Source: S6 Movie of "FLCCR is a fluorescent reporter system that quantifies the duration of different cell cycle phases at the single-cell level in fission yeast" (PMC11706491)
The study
The authors build a fission yeast (Schizosaccharomyces pombe) strain carrying four fluorescent markers, and follow single cells in unsynchronised cultures to time cell cycle phases and measure growth in different mutants.

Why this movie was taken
It is part of the set testing the stress MAP kinase Sty1 without added stress. These cells lack sty1 and express Atf1.10D, a constitutively active Atf1 that mimics Sty1-dependent phosphorylation; the strain serves as a control beside sty1Δ. Markers: mCherry-Pcn1 (magenta, nucleus; punctate during S phase), mCherry-RitC (magenta, cell membrane), Sid2-GFP (cyan, spindle pole body and division site), SynCut3-mTagBFP2 (green; in the nucleus during mitosis, in the cytoplasm in S and G2). Cells grow in EMM minimal medium at 30°C. Single panel; maximum projection of a 3 µm stack (0.75 µm steps), every 3 min for 10 h. Clock in h:min at top left. Scale bar 10 µm.

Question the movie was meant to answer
How long do cells of this genotype spend in each cell cycle phase, and how do they grow, compared with wild type and sty1Δ?

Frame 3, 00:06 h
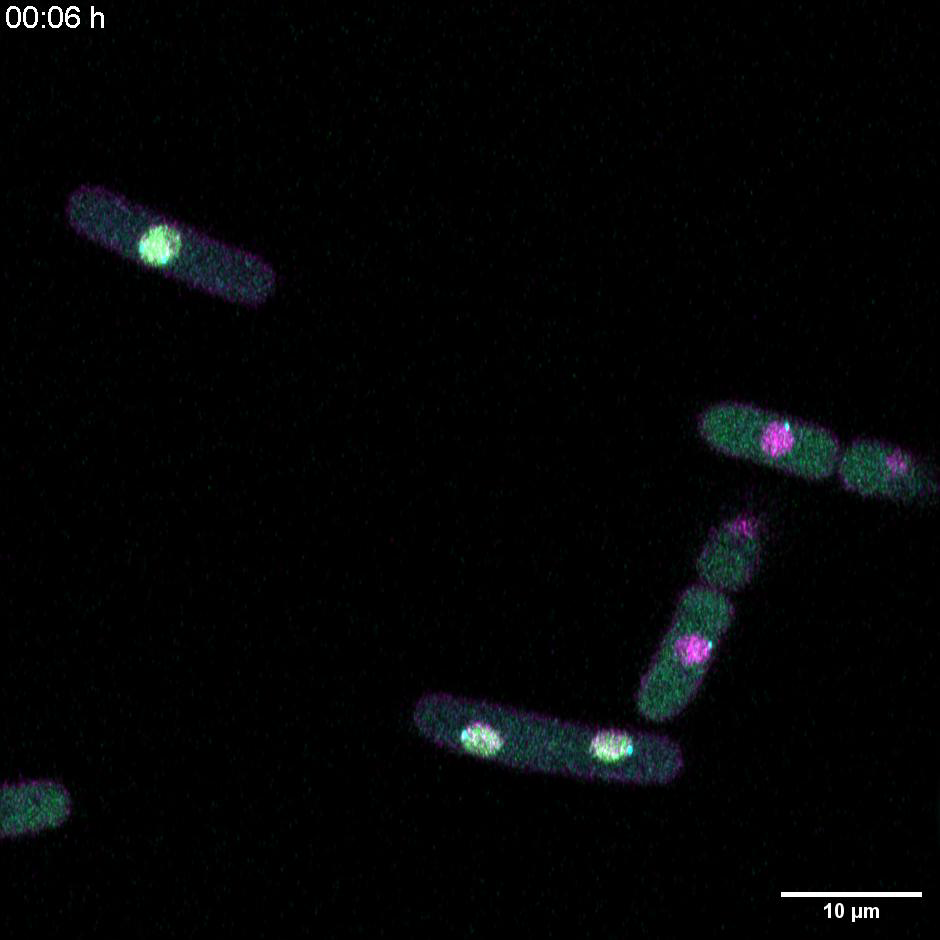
Fission yeast cells grow as rods by tip extension, spend most of their cycle in G2, and at a threshold size CDK drives them into mitosis, after which they split by medial septation. In other work, Sty1 promotes the G2/M transition and cells lacking it divide overlong (PMC6946801). Here Sty1 is absent but Atf1.10D mimics its phosphorylated target, so the strain tests whether active Atf1 alone can restore cycle timing and growth without added stress.

The culture is unsynchronised. The isolated cell is in early mitosis: CDK-dependent import has concentrated SynCut3 in its single, undivided nucleus, and Sid2 appears to mark two pole bodies close to it. The longest cell, about 19–20 µm, is in anaphase: its two nuclei have separated, Sid2 sits on their outward-facing poles, and both still hold SynCut3. No Sid2 is visible at its middle, so septation has probably not begun.

The two end-to-end pairs look like recently divided sisters in S or G2, with SynCut3 cytoplasmic and Pcn1 nuclear. Pcn1 looks grainy, but not clearly punctate enough to assign S phase. At about 16 and 19–20 µm, the mitotic cells exceed the 14 µm often reported for wild type (PMC6946801). However, wild-type cells with these same markers, in the companion movie, divide at about 14–20 µm, so two cells cannot settle whether size control is restored.

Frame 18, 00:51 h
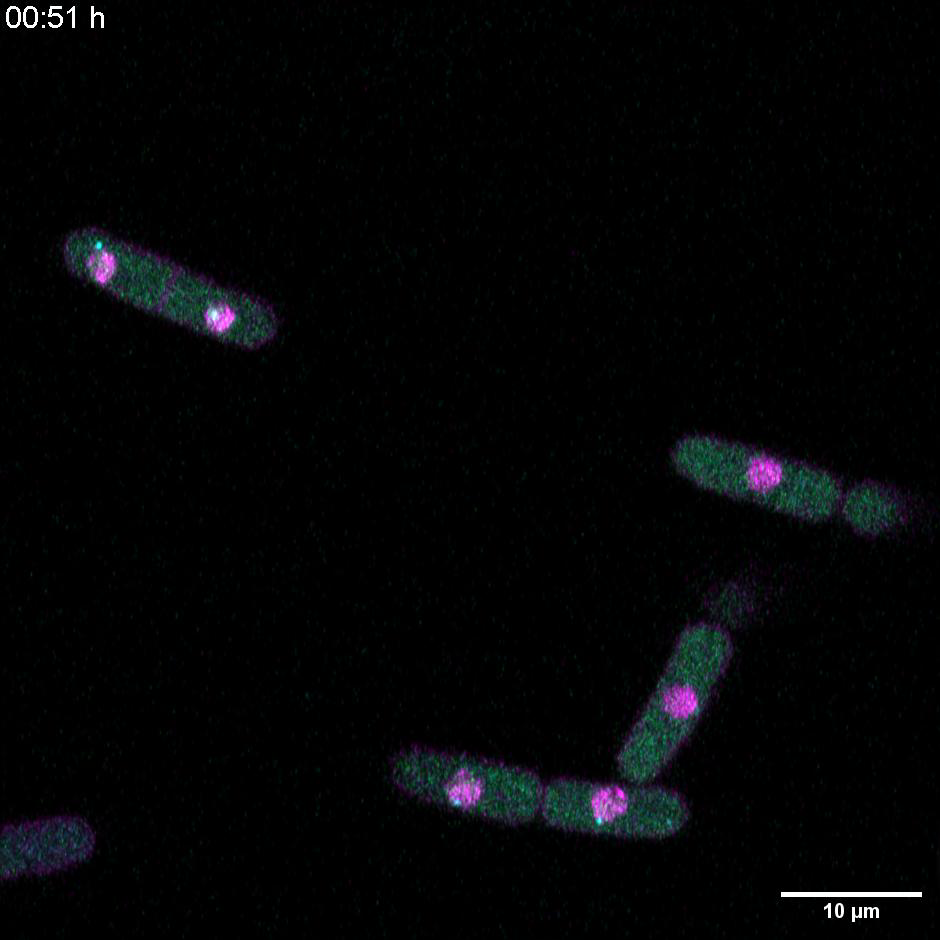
Both mitotic cells have left mitosis and built septa, and the longer one has divided. In the isolated cell, the spindle stretched the nucleus by 00:12 and had parted two daughter nuclei toward the tips by 00:21. As CDK activity presumably fell, SynCut3 drained back into the cytoplasm and Sid2 moved to the division site, where this kinase of the septation network is known to promote ring constriction and septum synthesis. RitC now lines a membrane across this cell's middle.

The longer cell ran ahead: Sid2 appeared medially by 00:12, membrane crossed by about 00:30, and the daughters separated between 00:42 and 00:51. The dividing cells' length stayed nearly constant until then, so the late gain probably reflects turgor rounding the new ends, a reshaping phase known in this yeast (PMC8797179).

Patchy Pcn1 in the daughters hints at S phase. The two neighbouring interphase cells grew from about 11 to 13 µm with smoother nuclear Pcn1, favouring G2. The cell at the field edge lost cytoplasmic SynCut3, perhaps entering mitosis, though its nucleus is out of view.

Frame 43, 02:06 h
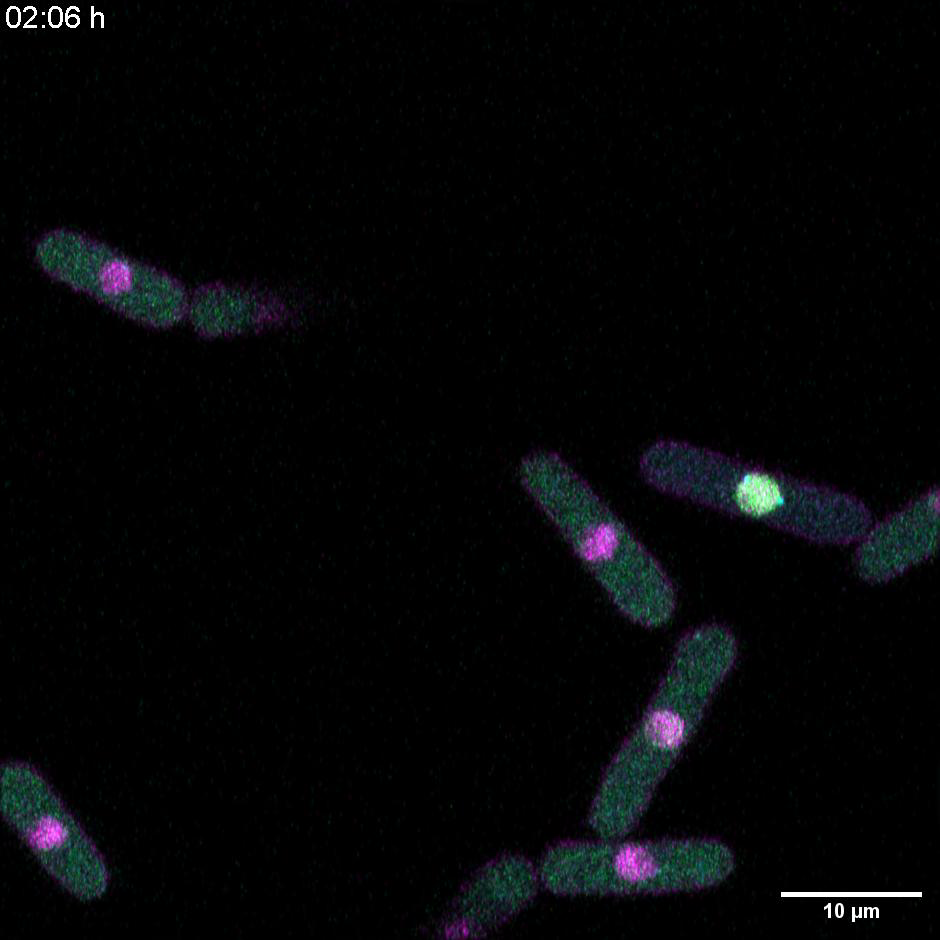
G2 growth ends in mitotic commitment here: the cell nearest the field edge lengthened from about 13 to 17 µm, and its nucleus began gaining SynCut3 by 01:54. Within the next 12 minutes, SynCut3 largely emptied from the cytoplasm, consistent with a sharp, self-reinforcing rise in CDK activity. Sid2 now marks pole bodies on opposite sides of the undivided nucleus, so a short spindle has probably formed. Its neighbour, grown from about 12–13 to 16–17 µm, shows the first nuclear SynCut3.

The cell at the opposite edge confirms its suspected mitosis: SynCut3 and Sid2 marked its nucleus at 01:03, then SynCut3 returned to the cytoplasm by 01:30. Its later swing suggests separation from an unseen sister.

The isolated cell's daughters separated by about 01:00. In the earlier-born daughter of the longer cell that stays in view, patchy Pcn1 and the Sid2 spot faded as it grew from about 11 to just over 14 µm, probably in G2, while the isolated cell's visible daughter grew only from about 10 to 12 µm. Three mitoses at about 16–20 µm fall within the 14–20 µm seen in wild-type cells carrying the same markers, so they give no evidence yet of a size defect.

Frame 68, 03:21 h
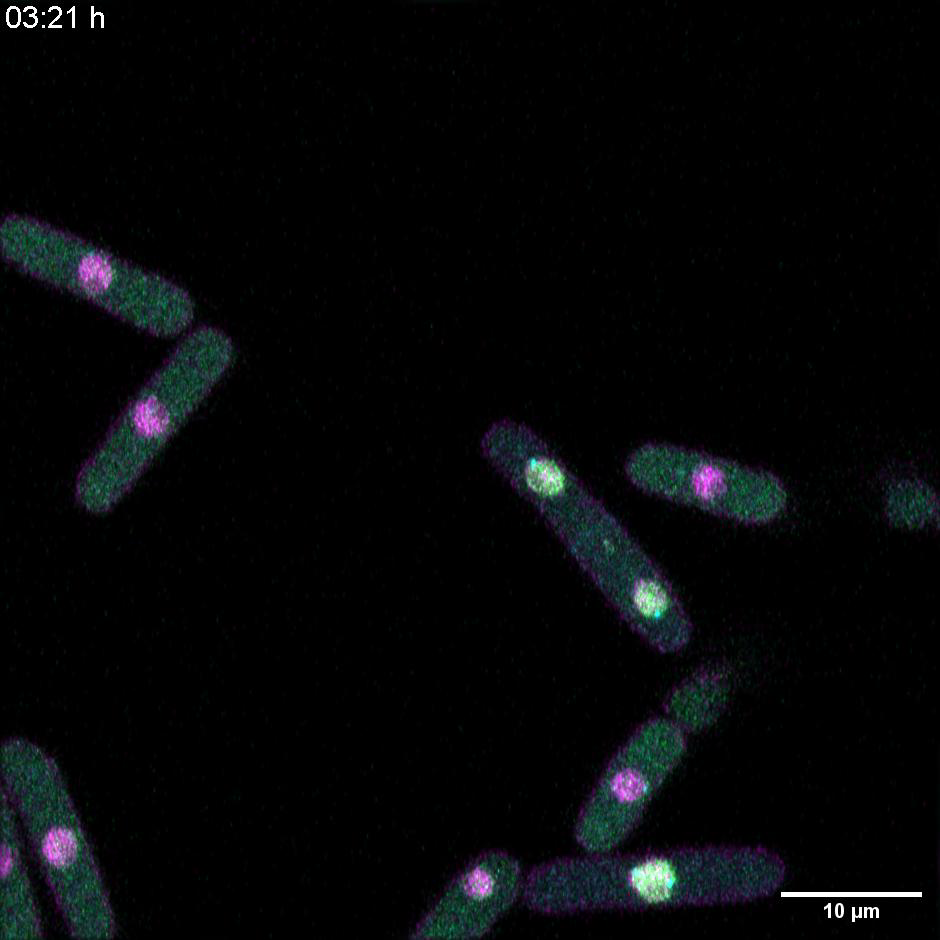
Growth-linked mitotic entry recurs here, and two cells run the full exit sequence. In the cell mitotic at 02:06, nuclei parted and Sid2 reached the division site by 02:18, SynCut3 was back in the cytoplasm by 02:42, and sisters separated by about 02:51. Its neighbour follows about 15 minutes later and has divided by about 03:06, so roughly 40–50 minutes pass from first nuclear SynCut3 to its cytoplasmic return. Pcn1 turns patchy in the daughter nuclei before separation, supporting S phase overlapping septation, as is known in wild type.

The next cell gained nuclear SynCut3 by 02:57 and is now in late anaphase, with Sid2 on outward-facing poles. A tiny SynCut3 spot between its nuclei, seen only now, is probably nucleoplasm left in the bridge of this closed mitosis.

The bottom cell, grown from 14 to nearly 19 µm, has just entered mitosis; its edge neighbour went through mitosis earlier. With the anaphase cell at about 21 µm, division size looks variable, and its upper end now lies at or just above the range of reporter-matched wild type, though sampling remains small.

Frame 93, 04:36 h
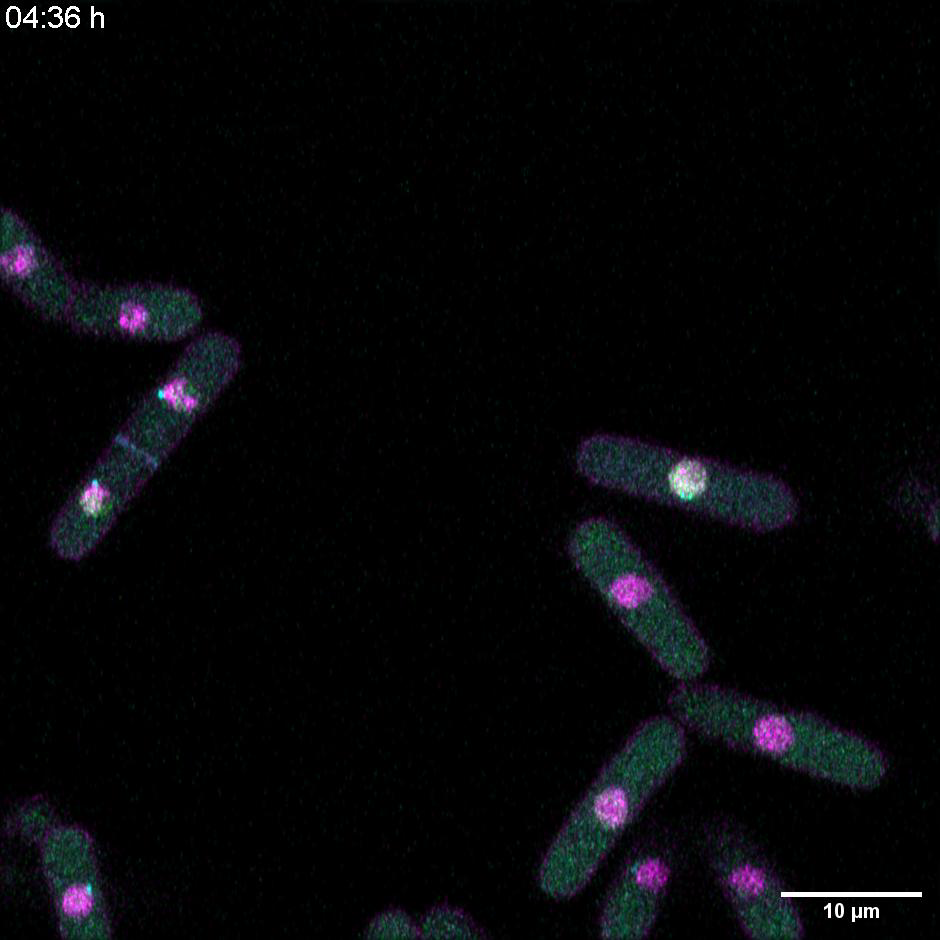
Mitosis stays brisk in these cells, while the two sisters that meet end to end differ in when they commit. Born together at about 01:00, both grew through G2, but in the sister at the field edge SynCut3 is nuclear by 03:45, its nuclei have parted by 04:00, and its daughters have swung apart by 04:36. The other stays in G2 until at least 04:00, then goes from nuclear SynCut3 at 04:09–04:12 through anaphase to a Sid2-marked septum by 04:36, at about 20 µm. The variability therefore lies mainly before mitosis, probably reflecting when each cell triggers CDK.

Pcn1 is clearly clumped in both nuclei of this undivided cell, the strongest evidence yet for S phase beginning before separation. The 21 µm cell separated by 04:00; its visible daughter has since lost its Sid2 spot, smoothed its Pcn1 and lengthened, fitting entry into G2. The long bottom cell also divided: its nuclei parted by 03:30, Sid2 spanned its middle from about 03:36, and it bent apart at the septum by 04:09.

The cell nearest the 21 µm cell's daughter grew from about 12 to 16 µm and is now in early mitosis, only about 105 minutes after separating from its sister, against 160–190 minutes for the end-to-end pair. G2 length thus varies widely.

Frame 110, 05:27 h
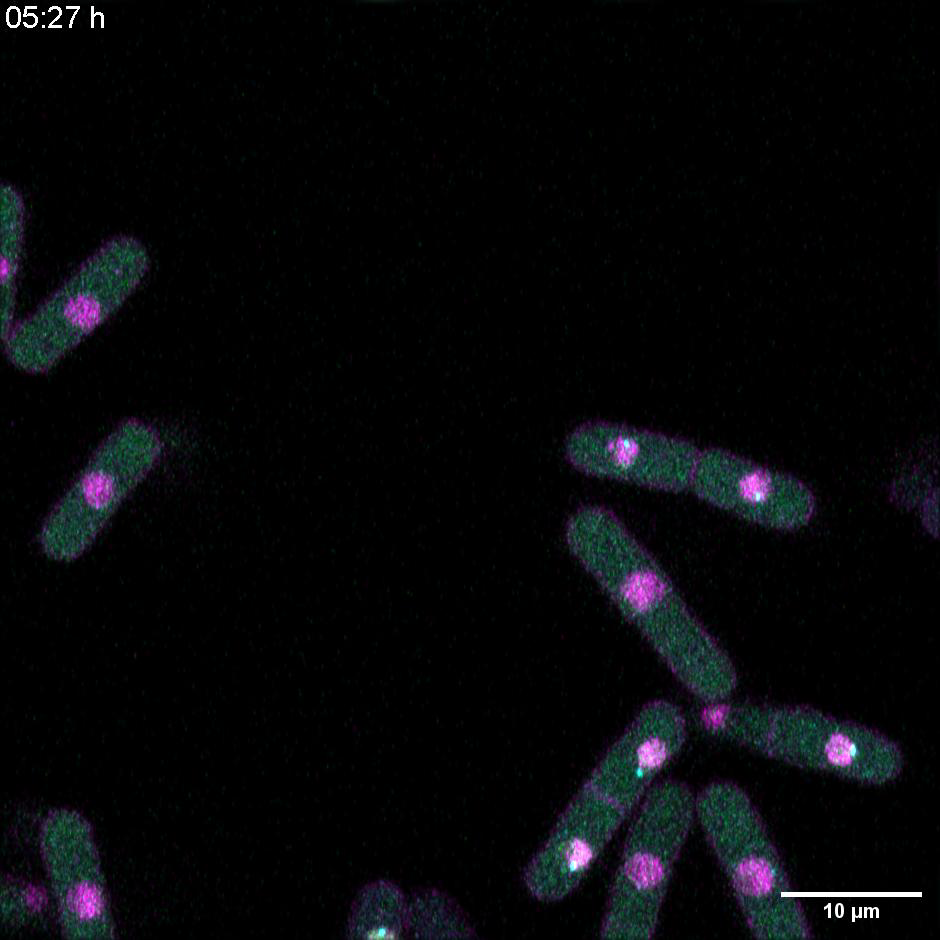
Once committed, these cells run mitosis on a similar schedule. The two end-to-end neighbours below the early-mitotic cell concentrate SynCut3 in their nuclei between 04:45 and 04:54, begin stretching them by 05:00 and have parted them by 05:09. Sid2 then marks their division sites, one slightly ahead, and by 05:27 RitC lines a dividing membrane in both while SynCut3 is largely back in the cytoplasm. That is about 40 minutes again, consistent with a fast, switch-like rise and fall of CDK activity. One daughter nucleus looks small and dim, probably because that end tilts out of the imaged volume.

The early-mitotic cell parted its nuclei by 04:54, lost medial Sid2 by 05:18 and now shows a cleft, with one clumped Pcn1 nucleus hinting at S phase.

The septated cell separated by 05:09; its visible daughter's Pcn1 smoothed and its Sid2 spot faded, fitting G2. Another cell grew from about 14 to 17 µm yet keeps SynCut3 cytoplasmic, while its neighbours committed at about 16 µm, so size at commitment remains variable.

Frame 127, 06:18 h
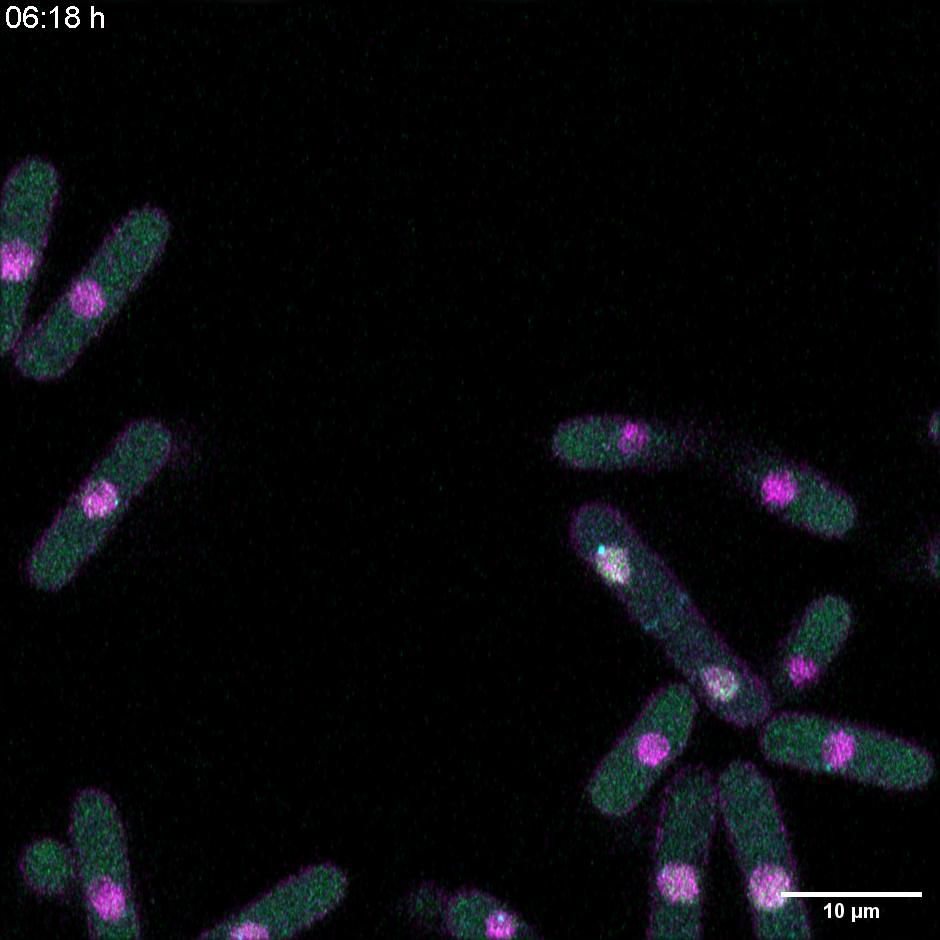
Mitosis runs start to finish in the long cell that was still in G2 at 05:27, so its commitment was delayed, not blocked. It grew from about 17 µm to nearly 20 µm. SynCut3 became clearly nuclear by 05:54 and had almost emptied from the cytoplasm by 06:00, pointing again to abrupt CDK activation. By 06:09 Sid2 marked both ends of a stretched nucleus. Nine minutes later the daughter nuclei lie about 11 µm apart, fitting anaphase B driven by spindle elongation. Faint Sid2 now sits at opposite edges of the cell middle, as expected for a ring, while the nuclei still retain some SynCut3: the septation network is reaching the division site as CDK activity presumably falls.

The three septated cells have separated into daughters, and patchy Pcn1 in one suggests S phase. The tilted daughter swung into view, supporting the earlier reading.

Two cells below show nuclear SynCut3, and the isolated one, grown from about 12–13 to 15–16 µm, is beginning to. Commitment size remains variable.

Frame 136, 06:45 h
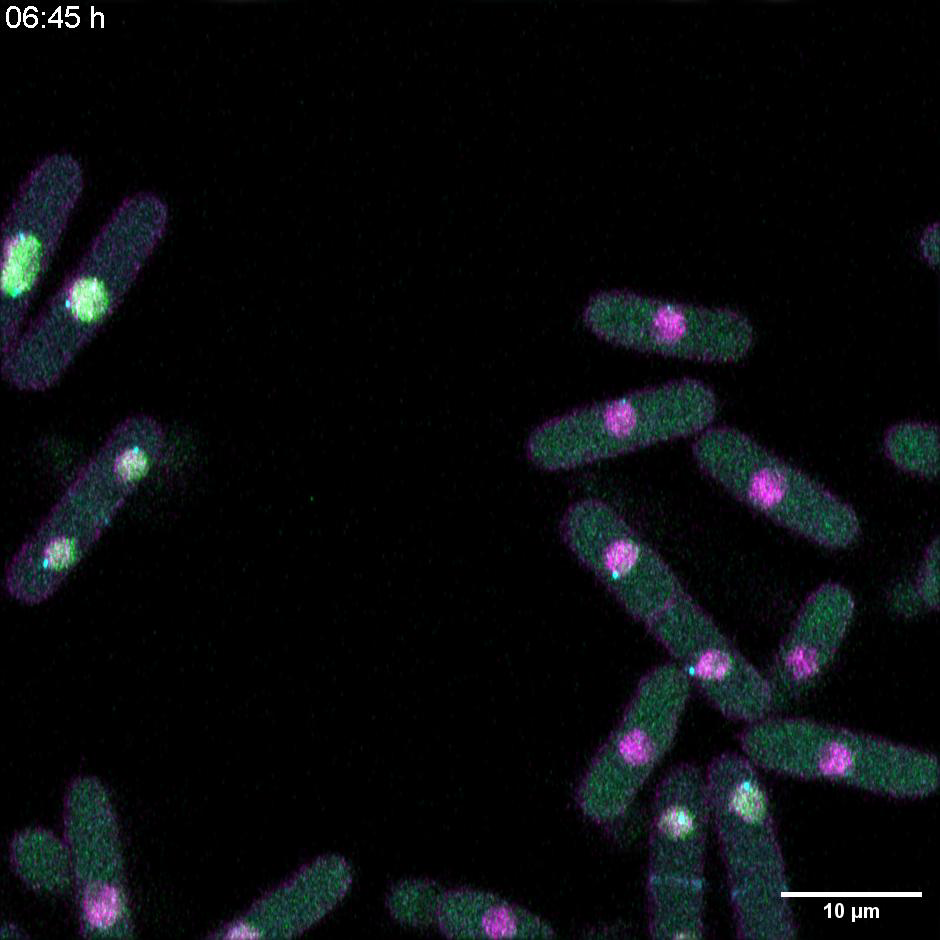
A wave of mitoses is passing through the culture at staggered phases. In the long anaphase cell, the Sid2 ring spread across the division site by 06:24, RitC lined a membrane there by 06:36, and medial Sid2 then faded. SynCut3 is mostly cytoplasmic again by 06:42, about 45 minutes after it became nuclear, so the schedule repeats. The pole bodies turned inward, probably as microtubules reorganised after spindle disassembly. Clumped Pcn1 again suggests S phase before separation.

Of the two cells below, one parted its nuclei by 06:36 and carries Sid2 across its middle; the other runs about 6 minutes behind. In the isolated cell, nuclear spacing grew from roughly 4.5 to 8 µm in 3 minutes, fitting spindle-driven anaphase B. Above it, the pair committed minutes apart: both nuclei filled abruptly with SynCut3 by 06:42, and the edge cell's is now stretching.

The three interphase cells opposite, with fairly smooth Pcn1, look G2. Their sudden lengthening or appearance mainly reflects cells tipping into the imaged volume, not growth.

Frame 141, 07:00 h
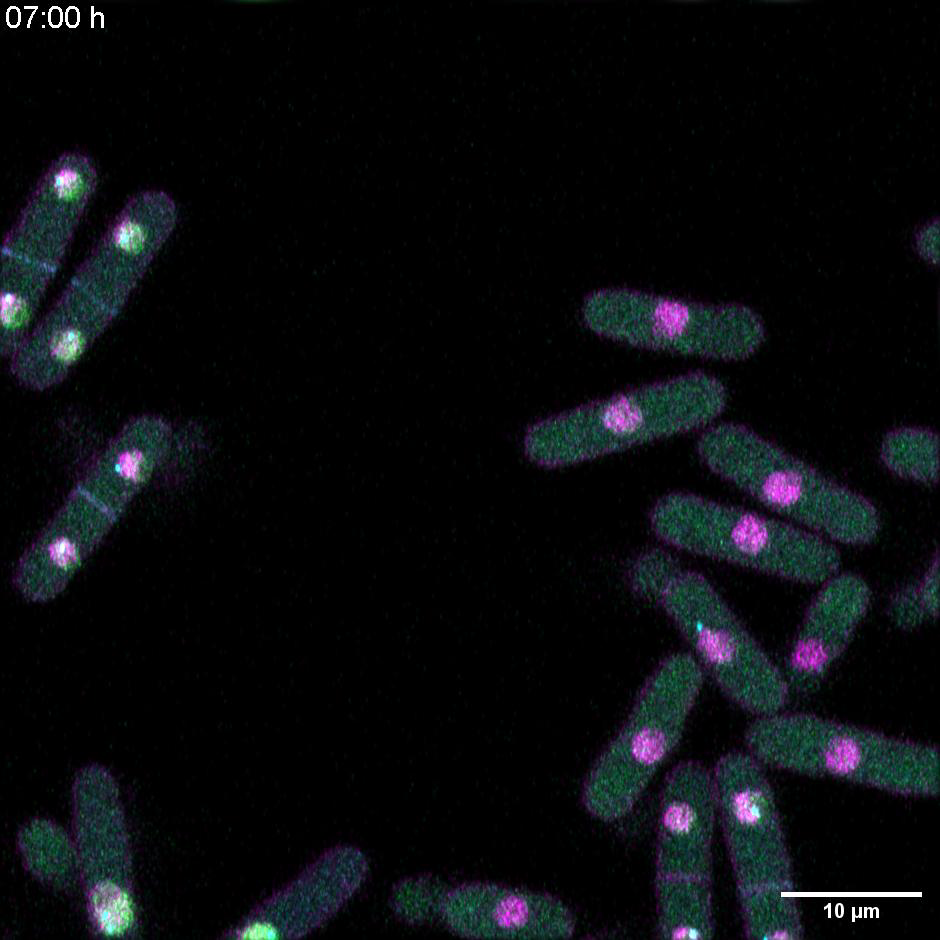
The wave of mitoses moves on to septation while two more cells commit. In the upper pair, the edge cell parted its nuclei by 06:48 and its neighbour by 06:54, so a few minutes' difference at entry carries through to exit. The neighbour's nuclei spread from about 7 to 10 µm in 3 minutes, then drew slightly closer as Sid2 appeared medially, probably because the anaphase spindle had disassembled.

In the isolated cell, Sid2 arrived medially by 06:48 and now spans the division site, while SynCut3 is largely back in the cytoplasm. The two septating cells below have lost most medial Sid2 and retain RitC-lined membranes.

The long cell's daughters bent apart at their septum by 06:51, nearly an hour after SynCut3 became nuclear. One tilted largely out of view; the other's clumped Pcn1 still suggests S phase. The full-length G2-like cell above came into focus and is not a newborn.

At the bottom edge, one cell has emptied SynCut3 from its cytoplasm into its nucleus. The other has been filling its nucleus gradually since about 06:45 and still keeps some in the cytoplasm, so it is just reaching the same switch.

